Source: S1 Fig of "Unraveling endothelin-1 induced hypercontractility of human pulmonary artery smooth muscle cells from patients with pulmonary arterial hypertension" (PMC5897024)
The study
The authors culture smooth muscle cells from the pulmonary arteries of people with and without pulmonary arterial hypertension (PAH), expose them to vasoactive peptides such as endothelin-1 (ET-1), and study how the cells' contractile behaviour is regulated, mainly through real-time electrical impedance of the cell layer.

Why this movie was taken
It is a direct microscope view of the cells, to set beside the impedance readings. It shows a non-PAH strain (Control-1) treated with ET-1; the dose is 100 nM in the text but 100 uM in the caption. Single greyscale transmitted-light panel; no fluorescent marker is mentioned. The black arrow marks a cell chosen by the authors. Images were taken when ET-1 was added (time 0) and every 5 min for 40 min, so the file's 241 frames contain many repeats. No printed clock or scale bar is visible in the frames supplied; the scale is not given.

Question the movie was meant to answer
Does the shape of the cells, including the arrowed one, change over 40 min after ET-1 addition, and if so how and when?

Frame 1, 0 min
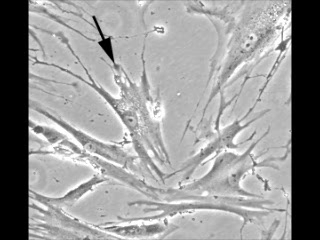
These are human pulmonary artery smooth muscle cells from a donor without PAH, grown on a flat surface. In the artery wall such cells set vessel calibre by pulling on their neighbours and matrix through actin-myosin bundles anchored at adhesions. From other work, ET-1 acts mainly through ETA, and also ETB, receptors: Gq signalling releases calcium, which activates myosin light-chain kinase, while RhoA/ROCK restrains myosin phosphatase and so sustains tension. The experiment asks whether that force visibly reshapes cells that are held only by their attachments, which would help interpret impedance, a readout of cell coverage and adhesion.

At ET-1 addition the cells are spread and elongated, with wide cell-free gaps between them and long, branching processes, some reaching neighbours. Thin processes could be extensions or remnants left by earlier retraction; one frame cannot tell. The arrowed cell has a broad, granular body, a nucleus with a clear nucleolus, and a ragged end at the arrow tip, where narrow strands separate phase-bright gaps; its borders with overlapping cells are hard to trace. A strongly refractile body beside it is probably a rounded cell or debris, already present before ET-1 could have acted. Receptors, calcium and myosin activity are not visible, so this frame serves as the shape baseline, not proof of a relaxed state.

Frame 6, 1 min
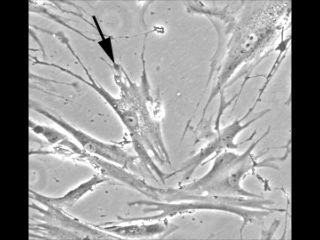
The cells show no change in shape: the arrowed cell keeps its granular body, nucleus and stranded tip, and its neighbours keep the same processes, contacts and gaps. This says little about how they are answering ET-1, because pictures were taken only every 5 min and the view labelled 1 min is most likely the time-0 exposure shown again.

In other work on smooth muscle, ET-1 raises calcium within seconds and myosin phosphorylation within a minute or so, so signalling could already be under way here without being recorded. Even a true 1-min picture could miss it, since anchored cells can build tension against their adhesions before their edges move. The stillness is therefore not evidence of a delayed or absent response, and the baseline stands until a new exposure appears.

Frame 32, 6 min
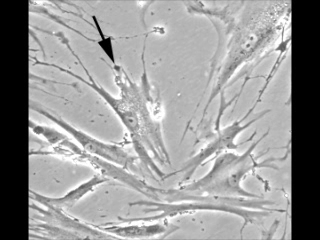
The cells are still anchored and spread about 5 min into ET-1, but the first small changes appear at the arrowed cell's two ends. The ragged tip has drawn into a denser, more compact knob with narrower strands behind it. At the opposite end, where the cell meets a neighbour's thin process, the fine tail that ran past the contact has clearly shortened, by about 3% of the cell's length. The nucleus has not moved and most contacts and gaps are unchanged.

This fits actomyosin tension that first pulls in weakly attached ends while stronger adhesions hold the body in place, probably through the calcium and ROCK signalling described earlier. The distant thin processes keep their beaded outlines, and any movement of other cells' ends is too small to separate from the baseline yet. Ordinary process remodelling or a slight focus change could explain part of this, and no untreated cells are shown for comparison. Later exposures must show whether the shortening continues.

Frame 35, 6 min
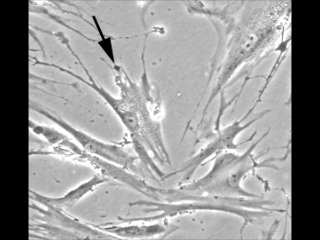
The cells show no further change: the arrowed cell keeps its compact tip, narrow strands, granular body and nucleus, and its neighbours keep the same processes and contacts. This is almost certainly the 5-min exposure shown again, so it neither confirms the slight tip retraction described earlier nor shows that shortening has stopped.

What happens next should depend on the balance between actomyosin pull and adhesion strength. In other work on smooth muscle, the ET-1 calcium peak has usually passed by about 5 min, and tension is then held largely by RhoA/ROCK restraint of myosin phosphatase, with some continued calcium entry. If that holds here, the cells could be pulling steadily on their anchors without moving their edges. The next distinct exposure is needed to tell progressive retraction from a small, one-off adjustment at the tip.

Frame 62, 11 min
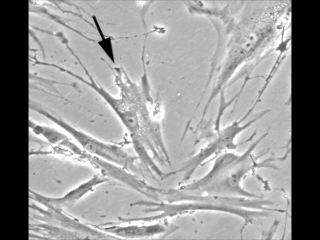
The arrowed cell draws its ragged end in a little further, so the tip retraction seen at 5 min continues in this new exposure, presumably the 10-min one. The compact knob has pulled a short way toward the cell body, by about 1% of the cell's length, and changed from rounded to a blunt wedge with a flat front, while darker material now partly fills the bright gaps between the strands behind it. The contact at the opposite end has crept inward by about as much. The nucleus has stayed in place, so both ends are moving against an anchored body.

A wedge stretched between fine side strands suggests a tip under tension, probably pulled inward by actomyosin while remaining adhesions hold its corners. Sustained RhoA/ROCK activity could drive this, but slow adhesion turnover without ET-1 could look similar.

The same slow creep is just detectable elsewhere: the broad process of the large granular cell and a branch tip of the cell below have each drawn back by only 1-2% of the arrowed cell's length since ET-1 was added. Most contacts and gaps are otherwise unchanged, so strong anchors still hold the cell bodies.

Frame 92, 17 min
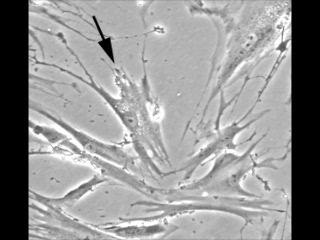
The arrowed cell keeps remodelling its ragged end, but this presumably 15-min exposure shows rearrangement rather than clear further shortening there. The blunt wedge has lost its broad, flat front and become a narrow, oblique strip at almost the same distance from the nucleus, while a small dark bead now sits between the strands behind it. The fine outer strand still extends past the tip, so at least some attachments or older remnants remain.

One possibility is that a corner adhesion let go and the stretched membrane collapsed, with cytoplasm drawn into the strands; the bead could instead be a particle that has settled there. Sustained actomyosin tension would favour this collapse, but ordinary adhesion turnover could do the same.

The opposite end is still withdrawing. The fine tail past its contact with the neighbour's process has almost gone, and the contact itself has moved slightly inward and lost its sharpest point, while the nucleus holds its position. Neighbouring cells keep their spread bodies, but the granular cell's broad process and the branch tips of the cell below go on creeping inward. Visible reshaping is therefore confined to thin ends but not to one cell, and tension itself remains unmeasured.

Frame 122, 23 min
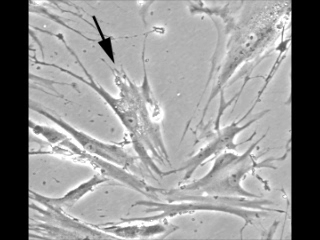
The arrowed cell keeps thinning its ragged end without pulling the outer strand in much, so in this presumably 20-min exposure the early tip retraction has slowed. The dark oblique strip has shrunk to fine threads, while the outer strand, the bead between the strands and the nucleus nearly keep their positions. The bead is attached, but it could be cell material or a particle stuck to the strands.

Cytoplasm has probably drained from the strip toward the body, leaving thin membrane and actin threads pinned by the remaining adhesions. If ET-1 is still sustaining tension, those anchors now balance it; equally, the threads may be the remains of ordinary tip turnover. The edge between this cell and the neighbouring thin process has become a cleaner inward curve, as expected of membrane stretched between anchors.

The clearest withdrawal is now in the branched cell below. The thick end of its upper branch has pulled back along its axis and left a fine, beaded trailing thread on the dish, and a second branch tip has also receded. Such threads form when a cell edge retracts faster than its last adhesions release. The granular cell's broad process has shortened a little more and looks denser. On the far branched process, two swellings now look like one knob, possibly merged cytoplasm. Cell bodies stay spread, so the shared change is in thin ends, not whole-cell shortening.

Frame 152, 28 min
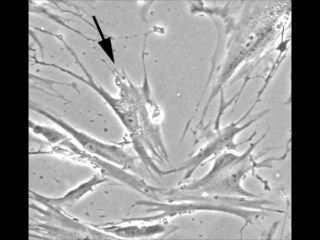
The arrowed cell is now almost holding its position: in this presumably 25-min exposure its outer strand creeps inward by less than 1% of the cell's length, the contact at its opposite end by about as much, and the bead and nucleus stay where they were. Remaining adhesions could be balancing ET-1-driven tension, but the same near-stillness would follow if local remodelling had simply slowed.

A process that comes from a cell beyond the field, and had ended just short of the strand above the arrowed cell's neighbour, has withdrawn. Its tip has pulled back toward its own cell, widening the gap, while the strand it faced stays in place. The broad process of the large granular cell also shortens a little more. Retraction is thus under way in several cells even while the arrowed tip is nearly still, which fits a field-wide change in the balance of tension and adhesion better than an event peculiar to one cell.

In the far branched process, the dense knob has become a smaller, pale-centred ring, while the process itself keeps its length and course. Cytoplasm may have drained along the process, or the swelling may have flattened or formed a vacuole; a small height change could also alter its phase contrast. Cell bodies remain spread, and shape alone cannot measure force.

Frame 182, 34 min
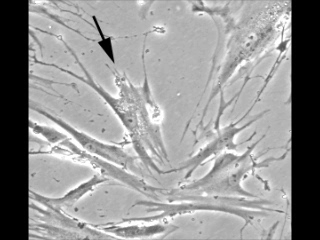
The arrowed cell pulls its outer end strand inward in a clear step, so the near-stillness at 25 min was a pause rather than an endpoint. In this presumably 30-min exposure, the strand's free tip has moved toward the cell body by about 5% of the cell's length, more than it had moved in all earlier exposures together, and the short threads beside it also look slightly drawn back. The nucleus stays in place, so the margin is shortening against an anchored body.

A step after slow creep fits an outermost adhesion letting go while inner ones still hold. Sustained ET-1-driven actomyosin tension, probably supported by ROCK, could load that anchor until it fails; ordinary adhesion turnover could release it too. The strand's recoil shows that it is a movable process rather than a fixed remnant left on the dish.

Other cells continue the same way: the process from the cell beyond the field has pulled back further and ends in a broad, blunt tip, and the granular cell's broad process has become shorter, thicker and denser, as if its cytoplasm were being gathered in. The pale-centred ring on the far process persists. Cell bodies keep their outlines, so whole-cell shortening is still not apparent, which leaves the tension in these well-anchored cells unmeasured.

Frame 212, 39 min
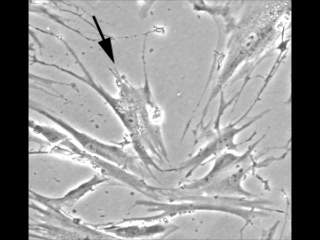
The arrowed cell draws in both ends more quickly in this last new exposure, presumably 35 min or later. Its outer strand moves toward the body by about another 5% of the cell's length, so the recoil continues, and a fine spike beside it has pulled back into the ragged margin. At the opposite end, the slow inward creep of the contact with the neighbour's thin process takes a larger step, turning a blunt dip into a shallow curve, while the nucleus stays in place.

Inward movement from both ends fits tension carried through the whole cell better than turnover at one tip. ET-1-driven, ROCK-sustained actomyosin is a likely source, although the neighbour could also be pulling the shared contact, and no untreated cells are shown.

The granular cell's broad process also makes its largest step back and is now a dense, stubby end, so faster withdrawal is not peculiar to the arrowed cell. A refractile, branched body has appeared beside a long process near this cell; that process keeps its course, so the body is probably settled debris rather than recoiled cell material. Cell bodies remain spread and anchored, so visible shortening is modest and at the thin ends.

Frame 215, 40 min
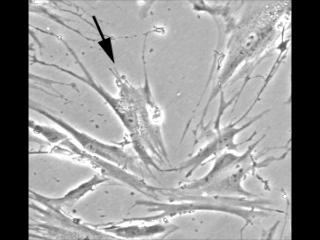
The cells show no further shape change: the arrowed cell keeps its drawn-back strand, ragged margin, nucleus and shallower contact with its neighbour, and the other cells keep their withdrawn tips. This is the same exposure shown again, so it does not show that shortening has stopped. Only eight distinct views have appeared where 0 to 40 min at 5-min steps would give nine, so one is missing; the last view could be 35 or 40 min, and any assigned time may be 5 min off.

Over the whole series, thin ends of several cells withdraw while cell bodies stay anchored. The arrowed cell's outer strand has moved in by about 12% of the cell's length and its opposite contact by about 6%, yet its nucleus has not moved. The granular cell's broad process has lost a similar few per cent, the cell below has left a trailing thread behind a shortened branch, and a process from beyond the field has pulled away. Actomyosin tension working against adhesions of unequal strength would explain this, with ROCK a probable support, but ordinary process turnover remains possible without untreated cells.

Strong anchors on rigid plastic could let cells build force with little movement, so limited shortening does not rule out contraction. Impedance could also register changes in adhesion or cell height that this view barely reveals.

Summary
Human pulmonary artery smooth muscle cells pull on adhesions through actomyosin. In other work on these cells, ET-1 gives a calcium peak at 30 s and then a sustained rise (PMC3471877), and RhoA/ROCK sustains tension by inhibiting myosin phosphatase (PMC5572347); none of this is visible here. From 0 to 6 min, the arrowed cell's ragged tip condensed into a knob and the tail at its opposite end began to withdraw. The knob became a wedge at 11 min, a strip by 17 min and threads by 23 min. The outer strand crept slowly, then recoiled in two steps by 34 and 39 min, about 12% of the cell's length in all. The opposite contact crept inward throughout, by about 6%, and flattened most at the end. The nucleus did not move.

Withdrawal was not confined to this cell. The granular cell's broad process shortened steadily and thickened, a branch of the cell below pulled back by 23 min and left a trailing thread, and a process from beyond the field withdrew at 28-34 min. Uneven adhesion release under tension is a probable explanation. Only eight of nine expected exposures are present, so times are uncertain by about 5 min.

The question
Yes: the arrowed cell changes shape, modestly and at its ends, starting by the first exposure after ET-1 and moving fastest in the last two. At least three other cells withdraw thin processes over the same period, while cell bodies stay spread and no cell is seen to round up or collapse. The movie answers how and roughly when shape changes, but 5-min sampling hides the onset. It cannot attribute the changes to ET-1 without untreated or pre-treatment frames, nor measure force. In other work, brain vascular smooth muscle cells lost surface area 30 min after 0.1 µM ET-1 while medium alone gave a median change near zero (PMC6449838), so an ET-1 cause is plausible here.

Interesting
1. A process entering from beyond the field ends just short of the strand above the arrowed cell's neighbour at 0-23 min, then recedes at 28 and 34 min and ends in a broad, blunt tip, while the strand stays. This is withdrawal of one process rather than thinning or loss of focus. Whether the two were joined at the start is uncertain. Fast imaging with a membrane dye, with and without ROCK inhibition, would test whether a link under tension gave way.

2. The far branched process carries paired swellings until 17 min, one dense knob at 23 min and a pale ring from 28 min. Cytoplasm may have merged, then drained or formed a vacuole. The sequence is clear; its meaning is uncertain. Cytoplasmic and membrane dyes with confocal sections would separate these.

3. Ends withdraw in several cells while nuclei stay nearly fixed, first by creep and later, in the arrowed cell, by steps. Central adhesions may hold the body while peripheral ones release one by one. I am fairly confident of the pattern, less so of the cause. Paxillin imaging with traction-force microscopy, alongside vehicle and ETA-blocked cells, would test it.

